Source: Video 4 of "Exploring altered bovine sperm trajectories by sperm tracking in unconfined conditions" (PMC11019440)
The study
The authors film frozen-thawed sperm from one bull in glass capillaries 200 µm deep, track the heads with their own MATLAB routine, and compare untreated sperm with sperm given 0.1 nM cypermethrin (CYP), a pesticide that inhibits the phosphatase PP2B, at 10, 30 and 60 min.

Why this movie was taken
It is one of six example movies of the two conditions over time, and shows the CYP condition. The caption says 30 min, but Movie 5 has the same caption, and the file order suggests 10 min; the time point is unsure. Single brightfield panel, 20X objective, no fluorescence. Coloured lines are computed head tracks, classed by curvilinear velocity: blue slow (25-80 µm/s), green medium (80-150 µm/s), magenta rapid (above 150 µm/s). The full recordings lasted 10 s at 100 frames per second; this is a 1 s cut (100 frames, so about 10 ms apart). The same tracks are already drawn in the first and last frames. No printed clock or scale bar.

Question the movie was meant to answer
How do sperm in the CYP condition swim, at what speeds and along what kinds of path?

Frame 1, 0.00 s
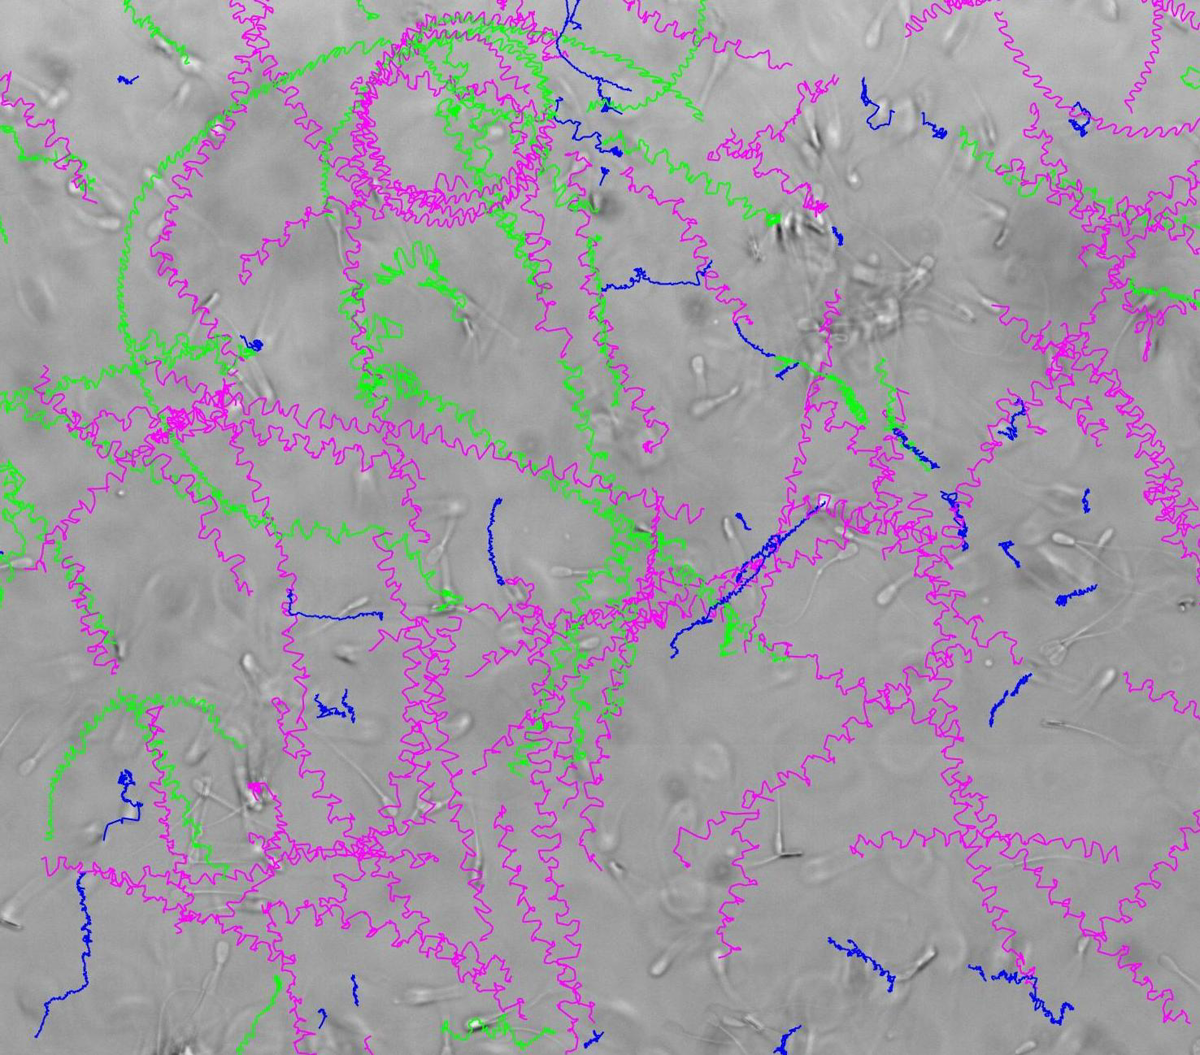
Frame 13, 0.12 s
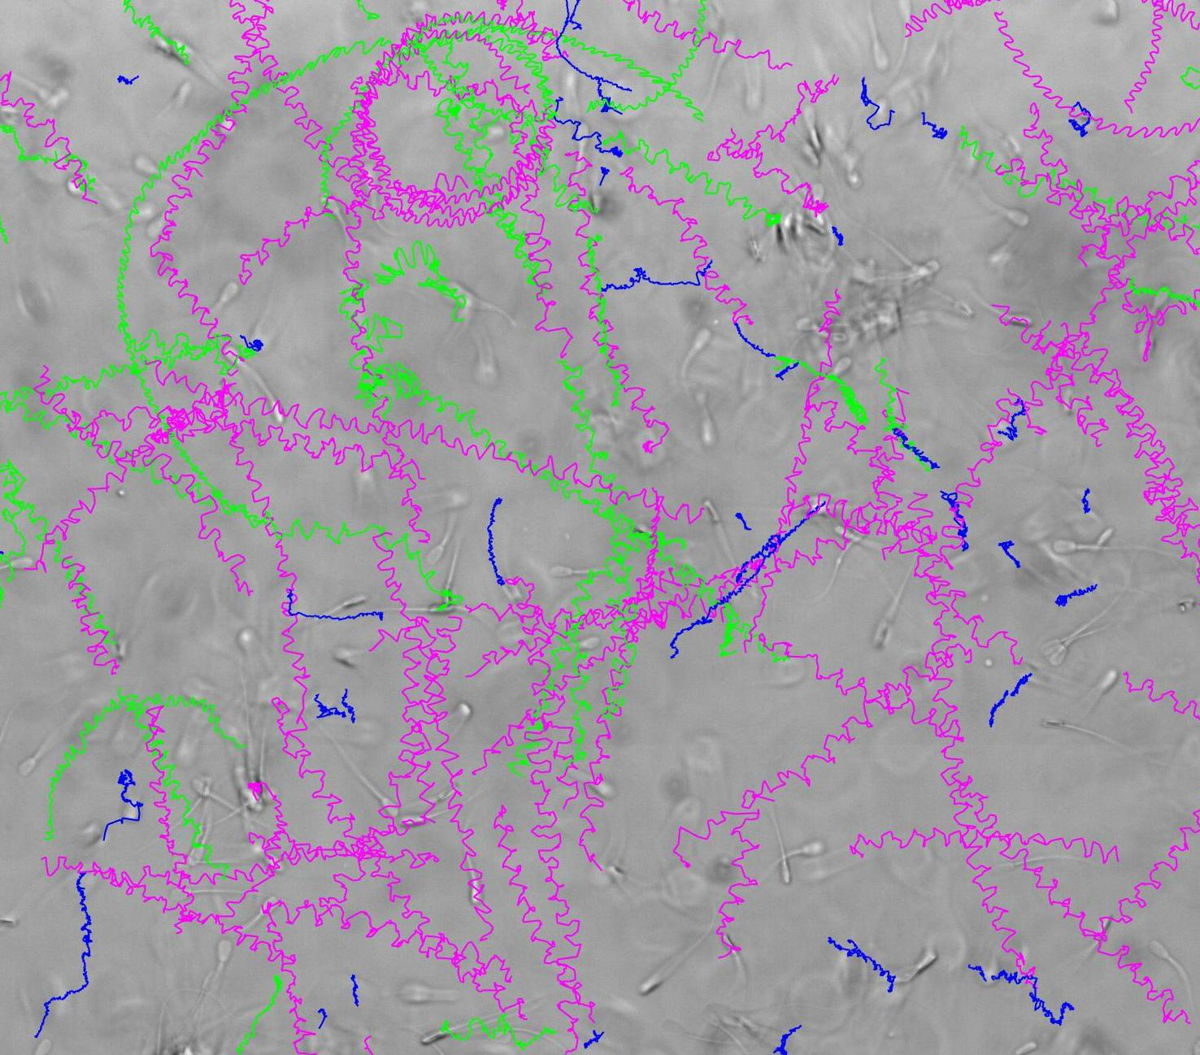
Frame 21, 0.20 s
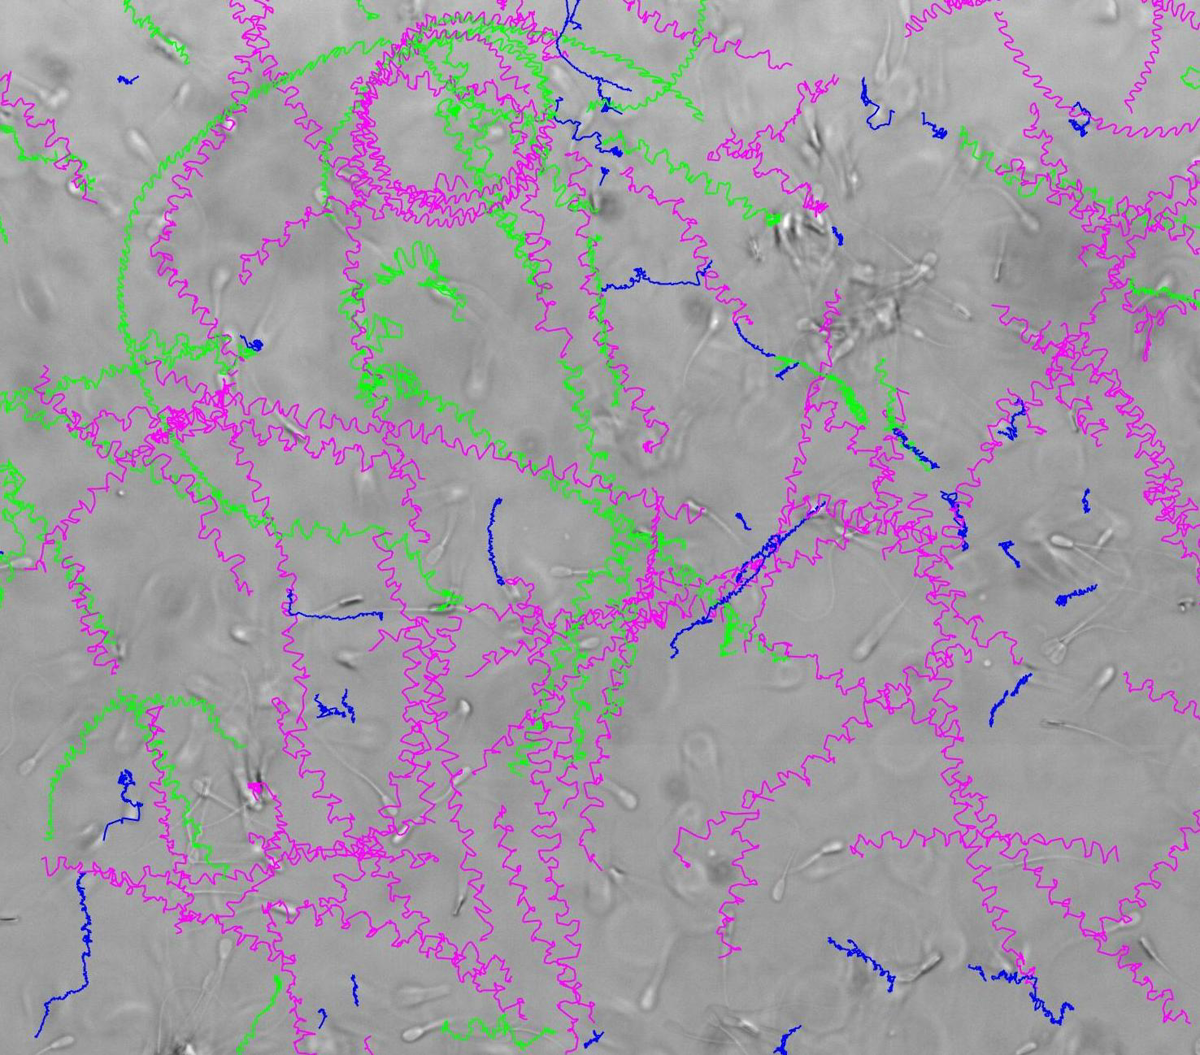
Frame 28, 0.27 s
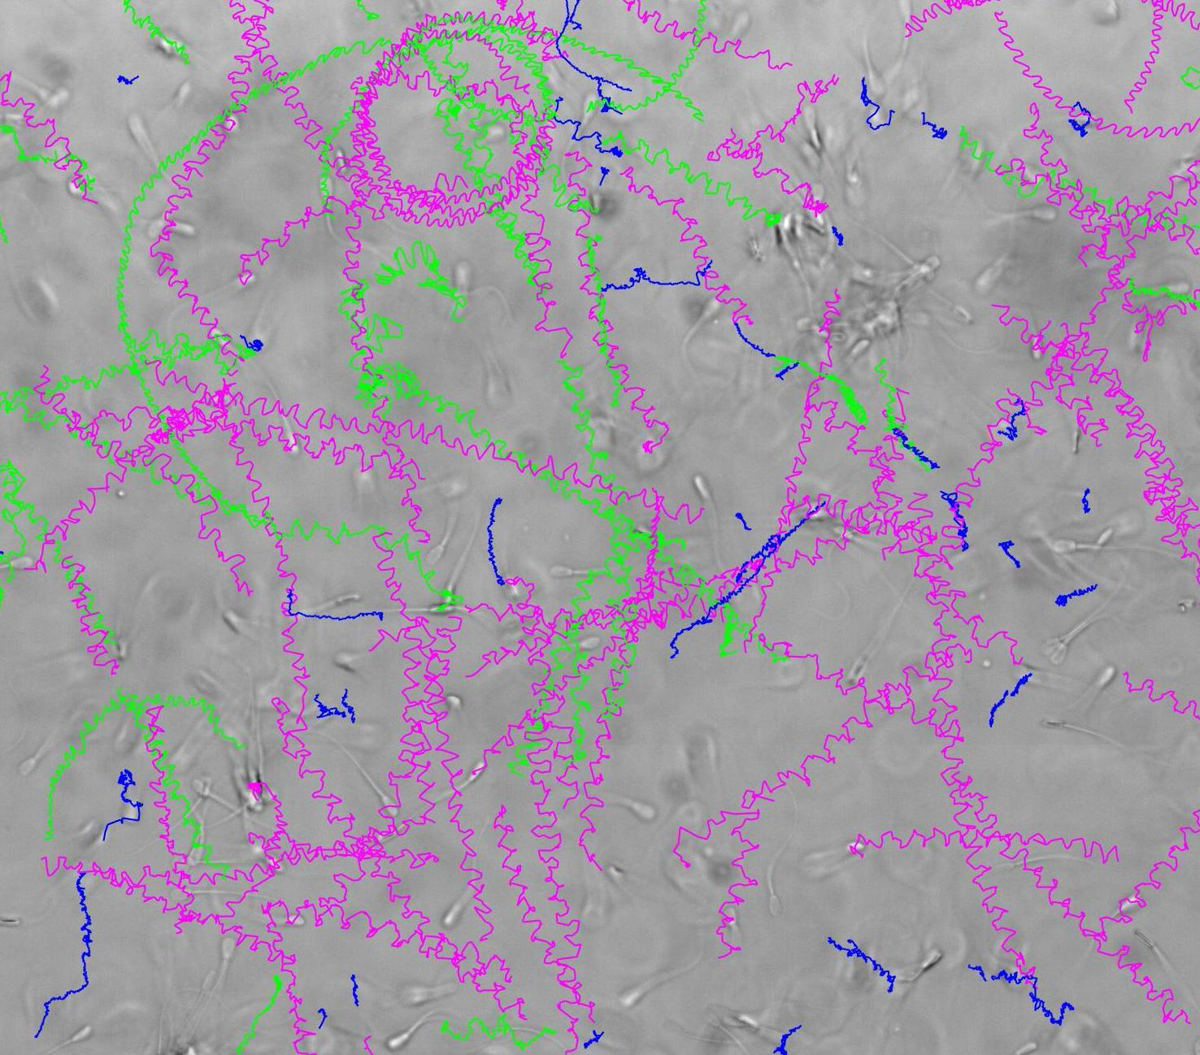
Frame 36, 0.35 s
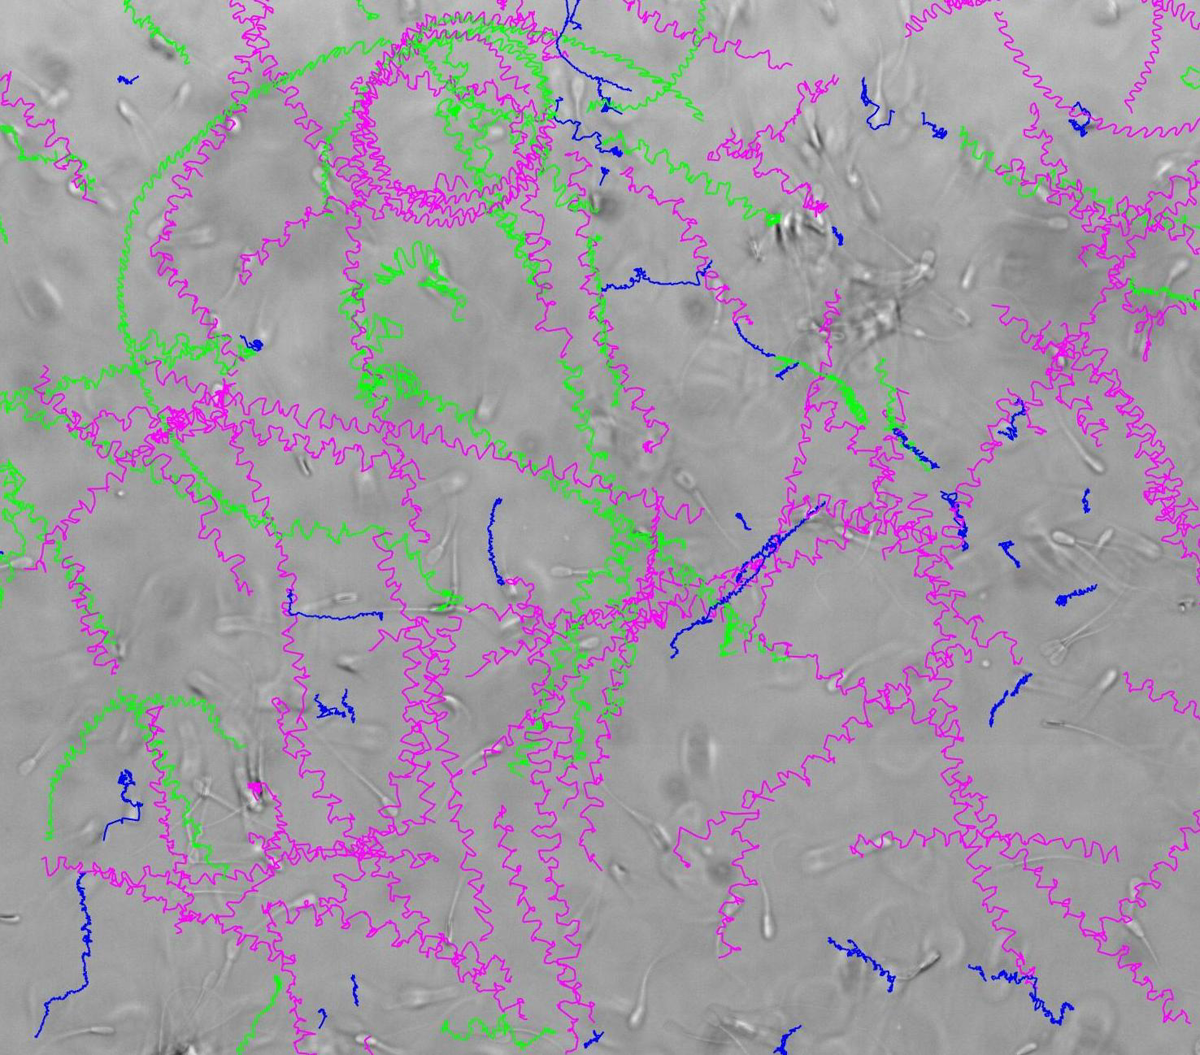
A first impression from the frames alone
Sperm with shorter head-turning cycles seem to gain less distance per cycle. Seen in frames and earlier measurements: the open-area swimmer covers about twelve head lengths per second with a cycle near 72 ms, or roughly 0.85 head length per cycle. The clump-side cell makes about five per second at 50-60 ms, about 0.3 per cycle. The lower-edge cell cycles at about 57 ms and, by my rough reading of its positions from 0.57 to 1.00 s, also covers about five per second. The held head cycles at about 50 ms with no travel. The notes record that rhythms differ but do not link rhythm to travel. Inference: fast turning may mark rocking, shallow beats or contact with a wall, and slower turning may mark fuller rolls or larger bends. A calcium- or phosphorylation-dependent trade-off between frequency and amplitude, where PP2B could act, is also possible. There are only about four cells, and one of them is held.

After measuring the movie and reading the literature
Short cycle, short stride: mostly a counting effect
Bull sperm whose heads blink faster do gain less ground per blink, but no more so than dividing an unrelated speed by blink rate predicts, and some heads blink twice per side-to-side swing; cells that swing faster tend to swim faster.

What cannot be decided comes first. Testing a real frequency-amplitude trade-off needs tail amplitude, cell height and longer tracks; none is available here. Also, the reader's literal pattern survives: travel per cycle falls with cycle frequency. The question is whether it means anything.

A swimming bull sperm turns its flat face and then its thin edge to the viewer, so in brightfield the head blinks. I could match three of the five named cells. The open-area swimmer blinks at 13.6 Hz and covers 269 px/s, about 12 head lengths. The probable lower-edge cell blinks at 16.6 Hz and covers about 130-160 px/s. A held head flickers at 19.2 Hz without travel.

Two things weaken the generalisation. First, a blink is not one event. In crops aligned to the path, the lower-edge cell goes edge-on twice per side-to-side swing and the open-area cell once. Per swing they gain 21.5 and 18.9 px, so the contrast disappears. Of 30 tracks with a clean swing, 9 are near two blinks per swing, 11 near one and 10 near neither.

Second, travel per cycle is speed divided by frequency. In 39 tracks from five distinct clips, speed is unrelated to blink frequency (rho 0.03), so the ratio must fall: rho -0.77 observed, -0.70 when speeds are shuffled. Against swing frequency, speed rises (rho 0.59, n=30; p=0.001 with shuffling inside each movie).

Several results go the other way. Speed rises less than in proportion to swing frequency (slope 0.56, interval 0.23-0.94), so travel per swing does decline (rho -0.50), though less than under independence; frequency error would exaggerate this. The ten 'neither' tracks show no speed-frequency relation (rho -0.07). In the main movie alone the relation is not significant (n=11, p=0.10). Nine slower tracks have no clean swing, and seven of them blink at 14-21 Hz while gaining only 3-8 px per blink. Those seven could be rocking or touching a wall, as the reader suggested; this is untested.

The pattern occurs in control clips, so it lends no support to a PP2B effect, but CYP was not tested.

The source paper, all five figures viewed, analyses no rhythm; Figure 1E shows edge-on heads as tracking gaps. PMC6199306 reports bull sperm on helical paths with higher average spin and net speed than on random paths, the same sign.

A separate caution: Movie 5 (CYP 30 min) is pixel-identical to Movie 2 (control 30 min).

Verdict: the cell readings are real; the proposed rule is not distinguishable from arithmetic and blink counting, and a mild true decline remains possible.

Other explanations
A. A real, mild decline of stride with frequency (trade-off): about 15%. For: travel per swing rho -0.50, slope 0.56 with interval below 1; 7 slow fast-blinkers. Against: the decline is weaker than all 4,000 speed shuffles; within-class travel declines are small (-0.25, n=11; -0.31, n=9); frequency error alone flattens the slope. A calcium or PP2B cause is untested.

B. Rocking or wall contact in slow or held cells: about 25% as a contributor. For: held and clumped heads flicker at 17-19 Hz with little travel (tracks 1, 71), and 7 of 9 tracks without a clean swing blink at 14-21 Hz at 64-114 px/s. Against it as the general rule: free swimmers blinking at 16-22 Hz move at 159-238 px/s (tracks 356, 1083, other3/8). Wall distance cannot be measured.

C. Tracking or overlay artefact makes the rhythm: under 5%. Rhythms are visible by eye in path-aligned crops and exceed frame-shuffled nulls. Wrong harmonics are a real risk in the 10 of 30 'neither' tracks.

D. CYP effect: not testable. One or two CYP clips, uncertain time, a duplicated file, different straws.

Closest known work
Nearest opened: PMC6199306 (Daloglu 2018, passages read). Bovine sperm in 3D with head spin measured. Average BCF about 12 Hz; helical paths have higher average spin (about 38 v 26 rad/s) and higher VSL (about 44 v 33 µm/s) than random paths; non-spinning cells lie close to the chamber surfaces. Same: deep chamber, bull sperm, faster rotation with faster net travel. Different: group averages; no distance per blink or per swing in the passages read. Left as new here: only the blink-to-swing count, and the warning that per-blink distance mixes 1:1 and 2:1 cells.
PMC8387022 (Zaferani 2021, passages opened): rolling keeps asymmetric bovine beaters progressive; viscosity lowers rolling frequency. No stride or blink ratio in the passages read.
Abstracts only, not opened: PMC4354980 (mouse rolling intervals tied to beat frequency), PMC6023239 (mouse alternating roll direction), PMC4667638 (bull and human slither near a surface), PMC10729817 (human head rotation).

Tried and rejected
My own earlier claims, withdrawn: that the reader's refutation condition is met (it concerns travel per cycle, which does fall), and that travel per swing is constant (slope 0.56, not 1).
First tracker lost fast swimmers when heads turned edge-on; replaced. One script timed out or returned nothing. Track 552 removed: a bead on a tail. Duplicates other1/182, other6/29, other3/399 removed. Movie 5 dropped as a copy. Excluding weak or sub-8 Hz blink peaks left no significant speed-blink relation (rho -0.12, n=32; -0.15, n=34). Speed v blink frequency in the 7 slow fast-blinkers: rho -0.61, p=0.15, too few. Not measured: tail amplitude, cell height, µm scale (the printed 6.5 µm pixel at 20X implies about 0.325 µm/px, but export scaling is unverified). No CTRL-CYP comparison was attempted.

